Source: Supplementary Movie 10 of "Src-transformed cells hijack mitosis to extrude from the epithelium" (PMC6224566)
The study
The authors express the oncogene vSrc, or other proteins, in scattered cells of the enveloping layer (EVL), the flat surface epithelium of the early zebrafish embryo, and film live embryos by confocal microscopy to see how these cells behave among normal neighbours.

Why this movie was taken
It tests a combination of effectors without vSrc. Tamoxifen-induced EVL cells express Cherry-Wee1 with CA-Cdc25 (to arrest the cell cycle at G2/M), phosphomimetic p120-catenin (p120-mutEE; the construct list says mutFF, apparently an error), active aPKC (aPKC-delN; the movie legend also says myr-aPKC) and the apoptosis inhibitor XIAP. Red is presumably Cherry-Wee1; the paper calls the cells GFP-positive but does not clearly say which construct carries the green label. Single panel, apparently the xy (surface) view. The printed clock runs from 0 to about 2 h 28 min, about 6.5 min per frame if evenly spaced; the legend says imaging lasted 6 h. Scale bar 15 µm.

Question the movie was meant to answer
What happens over time to the shape, integrity and position of an EVL cell expressing this combination?

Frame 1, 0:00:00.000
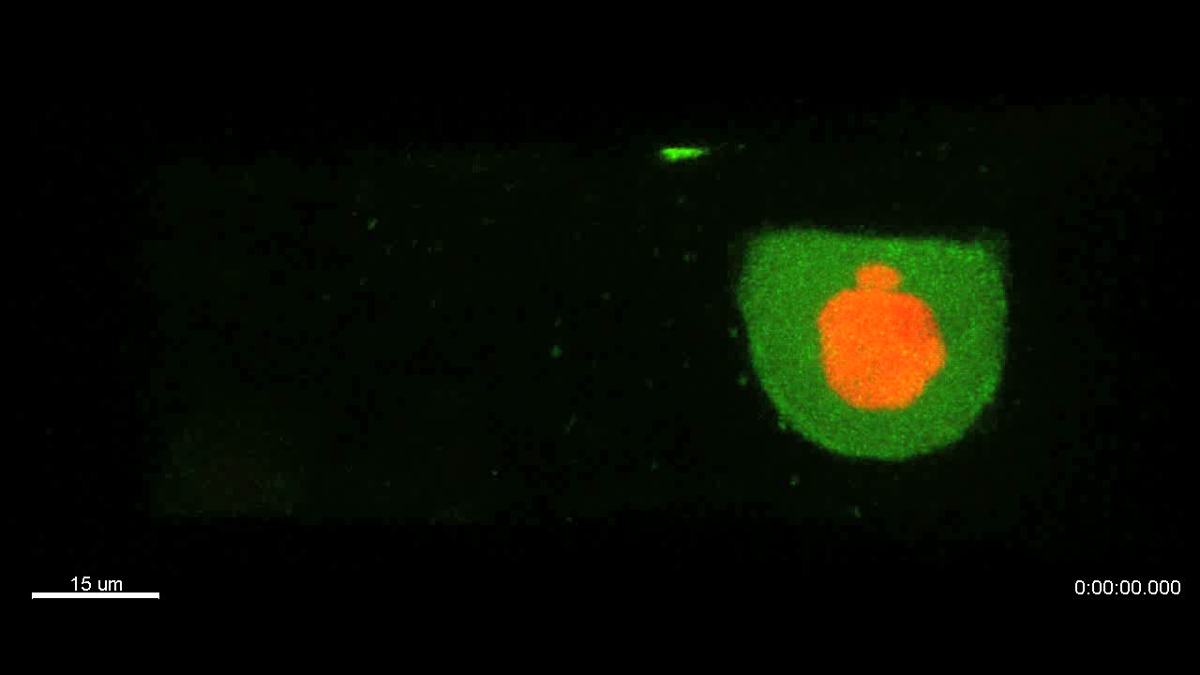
The enveloping layer is a one-cell-thick sheet of flat epithelial cells that seals the early zebrafish embryo. Its cells adhere to one another through cadherin junctions, which p120-catenin regulates, and aPKC helps define their apical surface. One cell here carries the effector mix, and its unlabelled neighbours, presumably normal, occupy the dark surroundings. Wee1 inhibits Cdk1 and Cdc25 activates it; the pair is used to hold the cell at G2/M, while altered p120-catenin and active aPKC perturb adhesion and polarity, and XIAP blocks caspases. The test is whether these changes, without vSrc, are enough to make a cell change shape, leave the sheet or break up.

At the start the cell still looks like part of the epithelium: it spreads about 30 µm across, with a smooth outline and corners that probably mark contacts with neighbours. The green label fills its cytoplasm evenly, so there is no sign of blebbing or fragmentation. Cherry-Wee1, presumably the nuclear signal, is concentrated in a sharply bounded nucleus, which argues for an intact nuclear envelope and against ongoing mitosis. A small lobe abuts this nucleus, either a nuclear bud or a micronucleus, perhaps left by an earlier faulty division. This surface view hides the cell's height, but the study's side view of the same cell (Movie 11) shows one broad lens, roughly 15 µm tall, with no part yet pushed above or below it.

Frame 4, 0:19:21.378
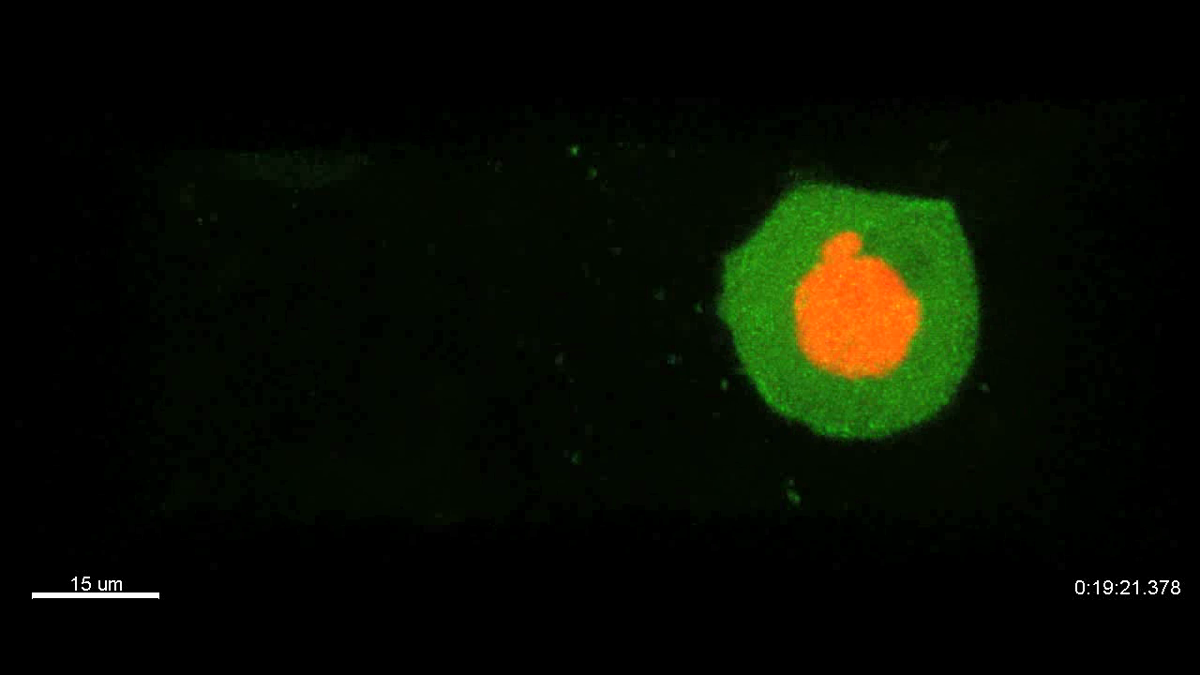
The cell is reshaping its borders while staying whole and spread. The long straight edge between its two corners first slants, with both corners drawn out; one side then rounds up, and by 19 min that side is angular again, while a sharp corner persists opposite. The area stays roughly the same, about 30 µm across, so the cell is changing outline rather than shrinking its surface. Probably actomyosin tension and shifting contacts with unlabelled neighbours pull on the corners, which suggests it is still attached there. Altered p120-catenin could make these contacts more labile, but normal EVL cells also remodel their junctions, and no control is in view.

Cherry-Wee1 remains confined to an intact nucleus, with no sign of entry into mitosis, as expected for a G2/M block. The small lobe tilts but stays attached, favouring a nuclear bud over a free micronucleus. A faint dim patch develops in the cytoplasm beside the nucleus, perhaps an organelle or vacuole excluding the label. The cell shows no blebbing, fragmentation or clear extrusion.

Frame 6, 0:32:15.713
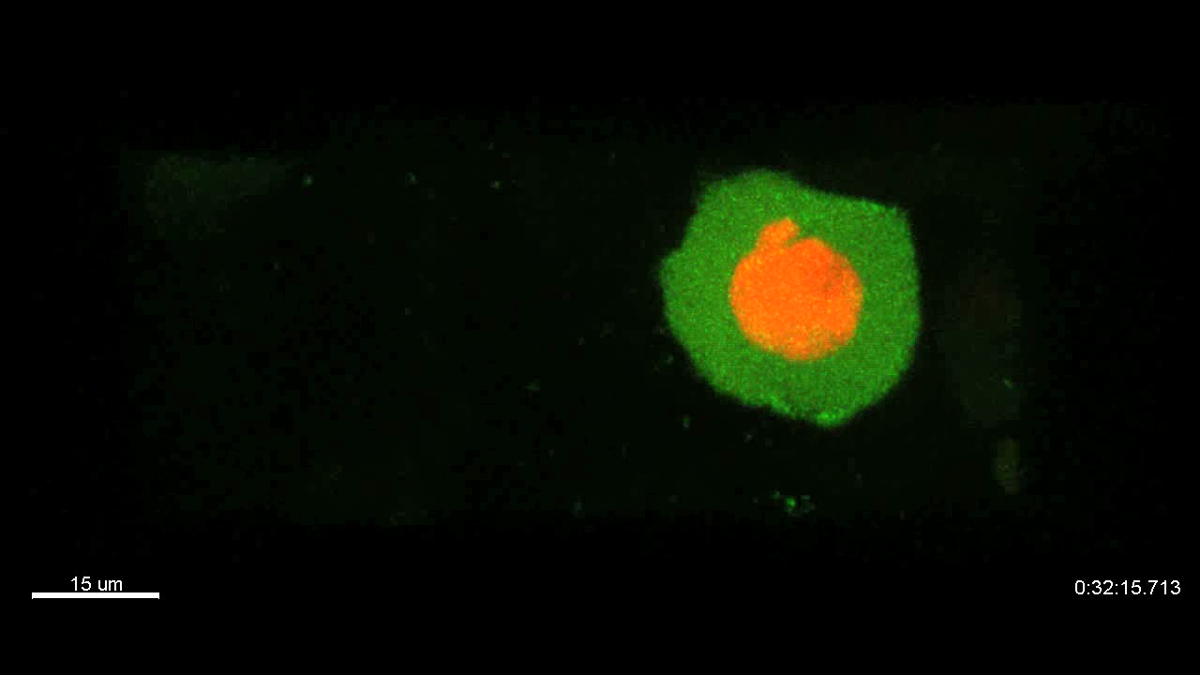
The cell keeps its place in the sheet while its borders continue to remodel. It moves about 7 µm, but a faint patch of signal at the far side of the field shifts by a similar amount in the same direction, so the tissue or embryo is probably moving as a whole rather than this cell migrating through it. The cell still spans about 30 µm. One edge bows inward between a rounded bulge and the persistent corner, and the opposite margin, curved before, comes to a blunt point, where the green label is slightly brighter. Uneven junctional tension or pressure from unlabelled neighbours could produce both changes, though early loosening of contacts cannot be excluded.

The nuclear lobe lengthens and a cleft deepens beside it, but its base stays joined, further supporting a bud. Cherry-Wee1 remains nuclear, without signs of mitosis. The dim cytoplasmic patch shrinks and disappears, so it was transient or moved out of focus. After 32 min, the effector mix has produced no visible blebbing, breakup or clear extrusion.

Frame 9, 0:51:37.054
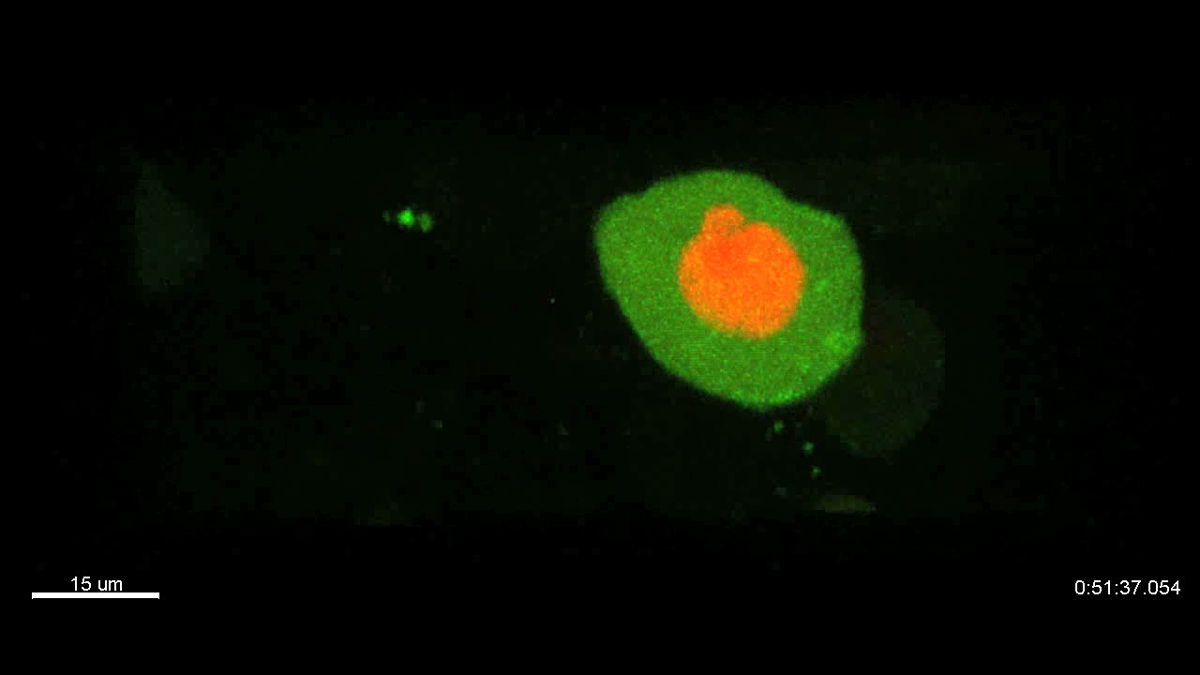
The cell stays whole and spread, but its margin changes from angular to smoothly oval and it is very gradually drawing in. Its outline is polygonal at first; by 45 min one corner is drawn into a short, dim and probably thin extension, which is pulled in by 51 min. The corner that persisted earlier is now blunt. This could mean that contacts pulling on the corners have relaxed or slipped, as perturbed p120-catenin might allow, but junctions are not labelled and the change may reverse. The cell still spans about 28–32 µm, yet its projected area has eased from about 730 µm² at 19 min to 670 µm², while the side view makes it slightly taller than at the start, as a cell beginning to round might be.

A faintly labelled, rounder cell comes to lie against or partly beneath one side, shifting farther than the expressing cell. It may be a deep cell moving below the EVL, though its depth is unclear. The nearby margin gains a small patch of brighter label of unknown cause.

Cherry-Wee1 remains mainly nuclear, but the cytoplasm now carries about half as much Cherry again as at the start, with little change in green. New synthesis, maturing Cherry or weaker nuclear retention could explain this. The bud shortens and rounds but stays attached. Mitosis, blebbing and clear extrusion remain absent.

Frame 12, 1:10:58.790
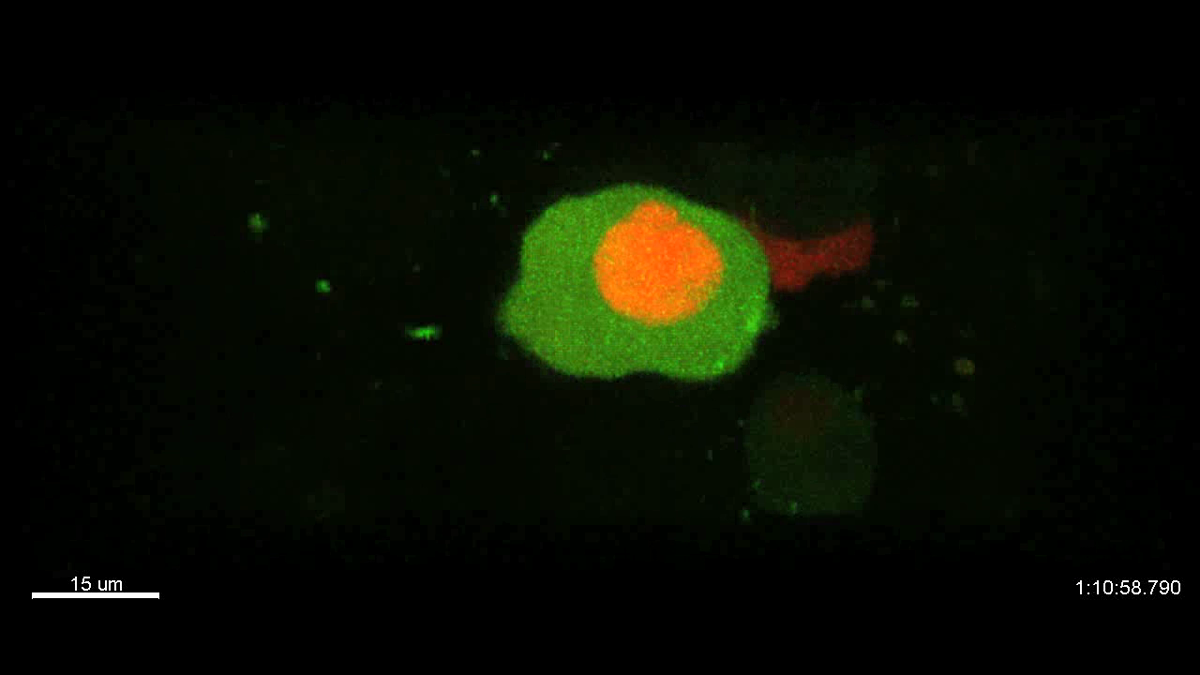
The cell now begins to tip out of the plane of the sheet while its margin keeps changing shape and its surface contracts. The smooth oval did not last: by 1:04 one side has straightened and drawn out a sharp corner, which suggests adhesion and tension persist there. By 1:11 that corner is a blunt lobe, the margin dips inward in places, and the cell narrows from about 28 to 23 µm in one direction while staying about 32 µm in the other. The side view (Movie 11) shows the lobed side sinking while the opposite side stays level with the surface, so tilting accounts for part of the narrowing, with cortical contraction or squeezing by neighbours as likely drivers. A faint fringe at the lobe and beside the brighter marginal patch may be thin protrusions or retracting contacts.

The faint round cell moves away, leaving a gap, and the side view places it roughly 12 µm below the surface, so it is a deep cell not joined to this one. An angular body with diffuse Cherry appears at the margin by 1:04, at the level of the EVL, and its surface area halves by 1:11. It could be a neighbouring EVL cell constricting its apex, as some EVL cells do when they delaminate during normal development (PMC8460252), or a dying cell squeezed by its neighbours.

The nuclear bud broadens and seems to flatten into the main nucleus, though the tilt may simply turn it out of view. The nuclear outline stays intact, and there is still no mitosis, breakup or completed extrusion.

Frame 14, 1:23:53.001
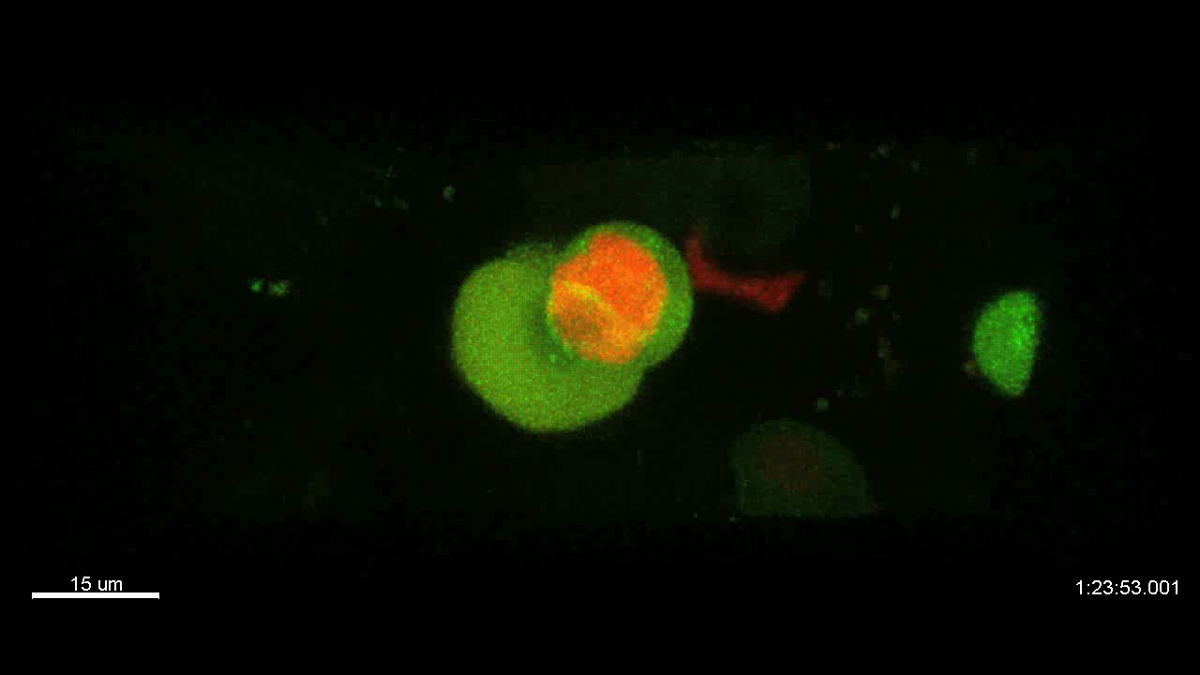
The cell stops cycling between shapes and divides into an upper nuclear compartment and a lower cytoplasmic one, so part of it is being extruded basally. By 1:17 it contracts to about 25 µm both ways, with a deep notch and lobes. The side view (Movie 11) shows these lobes pushing about 10 µm deeper than before, while the nuclear part stays at the level of the sheet. Six minutes later a smooth lobe, about 22 µm wide and without a visible nucleus, lies mostly below a rounder nuclear compartment of about 17 µm, joined to it at a waist. Cortical contraction and weakened junctions probably squeeze cytoplasm through the base of the sheet. The missing second nucleus argues against ordinary division.

The nucleus elongates, then a curved band of green label crosses it beside a dimmer patch, suggesting a fold, overlying cytoplasm or the boundary where the compartments meet. Cytoplasmic Cherry, already raised, steps up by about a quarter between 1:17 and 1:24 as nuclear Cherry dims, which fits leakage from a nucleus under mechanical strain, although most Cherry is still nuclear. In other systems, mechanical stress makes nuclear membrane rupture more frequent (PMC7529418).

The bright labelled body entering far away lies below the sheet. It is probably another cell or fragment and is not visibly shed by this one.

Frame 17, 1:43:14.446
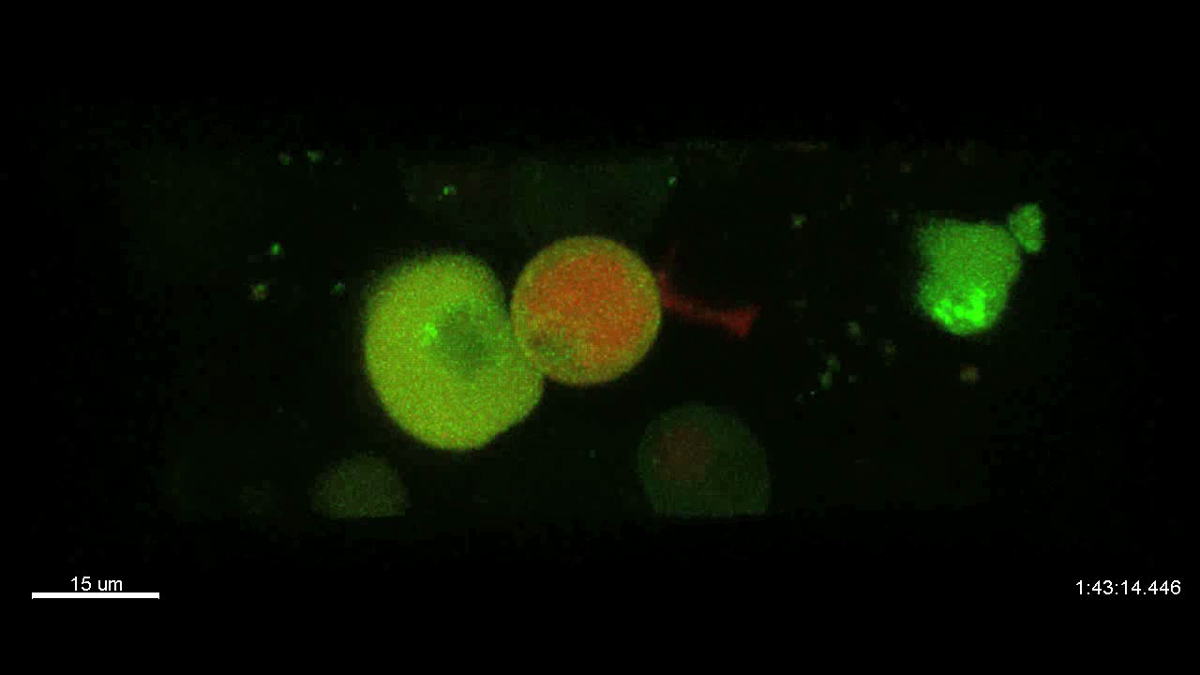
The cell now splits across the sheet into two bodies: a nucleus-containing sphere about 18 µm across, which stays at the level of the EVL, and a larger cytoplasmic body of 21–23 µm that sinks beneath it. In surface view they overlap until about 1:37, then lie side by side by 1:43 as their centres move from about 12 to 16 µm apart. The side view (Movie 11) shows one waisted cell until 1:37 and two bodies at 1:43, the cytoplasmic one centred roughly 14 µm deeper. Cortical tension probably rounds up each part and severs the bridge between them, though a fine thread could escape detection. The angular Cherry-positive strip, also at EVL level, moves with the nuclear sphere while the cytoplasmic body shifts farther, so the sphere may be anchored there.

Nuclear containment is also weakening. Nuclear Cherry falls by more than a third, its border blurs and it spreads toward the sphere's edge, while the cytoplasmic body gains Cherry. This suggests a leaking nuclear envelope, although escape from the G2/M block remains possible. The curved band is gone after the separation, favouring overlapping cytoplasm or the boundary between compartments over a nuclear fold. The cytoplasmic body has a dim region beside a bright spot, perhaps a vacuole or indentation, but no Cherry-filled nucleus.

Far away, a small labelled piece appears apart from the distant body at 1:30 and touches it by 1:43.

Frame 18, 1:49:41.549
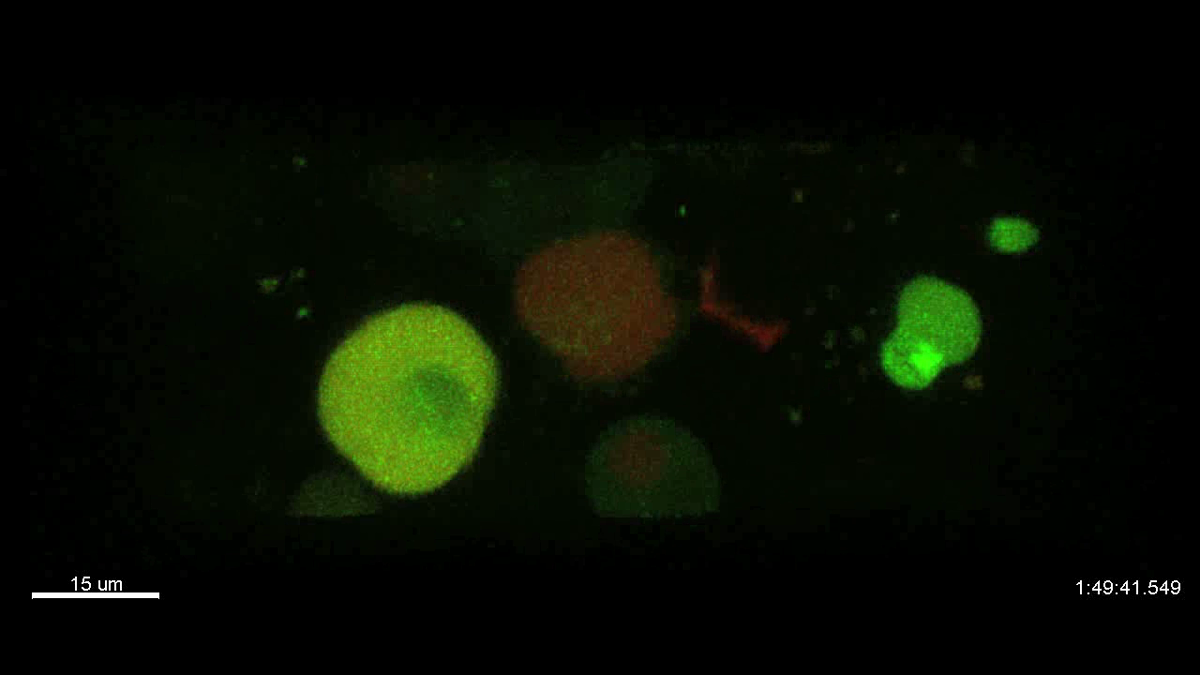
The cell has now broken into two visibly separate bodies, and the nuclear one at the level of the sheet is losing its contents. The cytoplasmic body, still 21–23 µm across, moves away and leaves a gap of about 5 µm; the side view (Movie 11) places it entirely below the EVL, among the deep cells. It keeps both labels at full strength while both roughly halve in the nuclear body, so they no longer share cytoplasm.

In the nuclear body, Cherry-Wee1 is dimmer and evenly spread, with no nuclear border. Nuclear envelope failure followed by leakage through the plasma membrane could explain this. Green falls about as steeply as Cherry, as expected if the membrane has become generally permeable rather than releasing one protein selectively. The outline is softer, but the body remains at the same depth as the Cherry-positive strip, which stays sharp, so defocus is an unlikely cause. With XIAP present, this is possibly caspase-independent lysis, though no death marker is shown.

The cytoplasmic body keeps its dim region, probably a vacuole or indentation. The Cherry-positive strip separates from the nuclear body, weakening the earlier anchoring idea. The distant labelled body becomes two-lobed and moves away from the small piece beside it, which it did not shed here because the piece was already separate.

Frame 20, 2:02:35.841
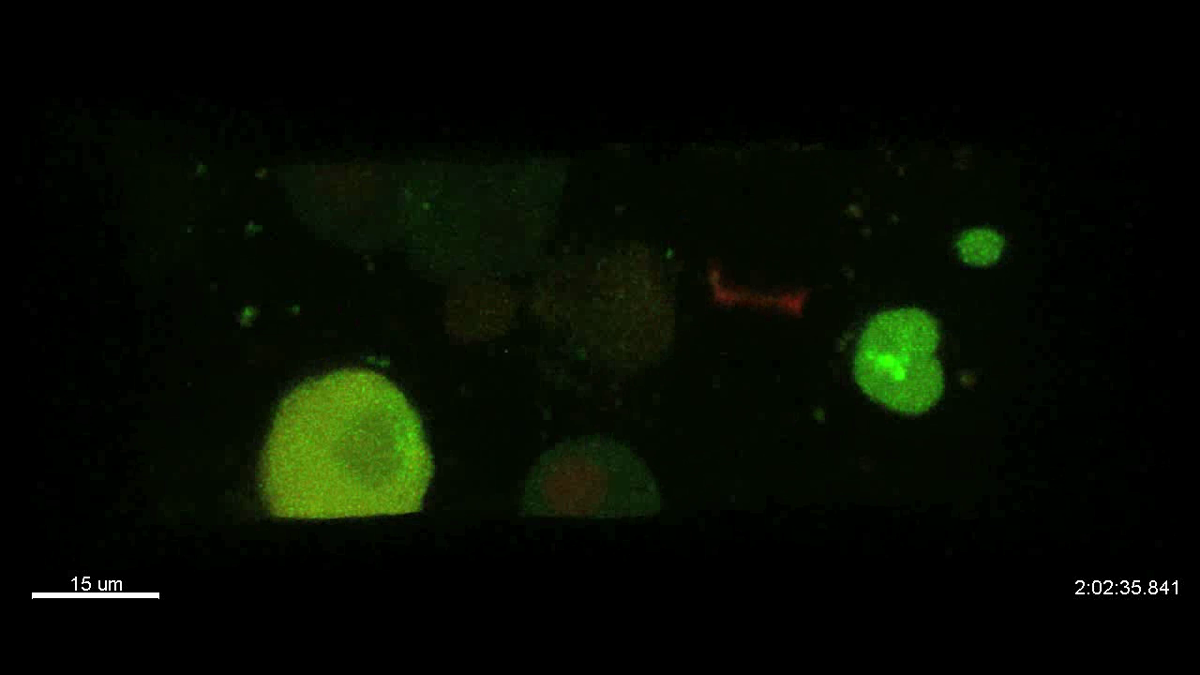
The nuclear body is now reduced to a dim, flattened remnant, strengthening the case for lysis. By 1:56 most of its Cherry-Wee1 is gone, and a separate faint round body about 8 µm across has appeared near where the two halves last touched. This could be an expelled nucleus, a bleb or a piece of the severed bridge. In the side view (Movie 11) both are thin layers at the level of the EVL, where the nuclear sphere had stood about 16 µm tall, so it has collapsed within or against the sheet. By 2:02 the remnant, about 16 µm across, is ragged and fainter still. Photobleaching is an unlikely cause, because the cytoplasmic body and the Cherry-positive strip hold their brightness and a nearby deep cell keeps a discrete Cherry-positive nucleus.

The cytoplasmic body stays bright in both labels, so its membrane still holds its contents. Its dim region swings to the opposite side with a transient notch, then returns, suggesting that it is rolling or deforming, as a body free of the sheet might. Its drift is partly shared by other cells, and the field edge now crops it.

The distant labelled body rounds up and becomes two-lobed again without dividing, so its earlier shape did not necessarily mean breakup.

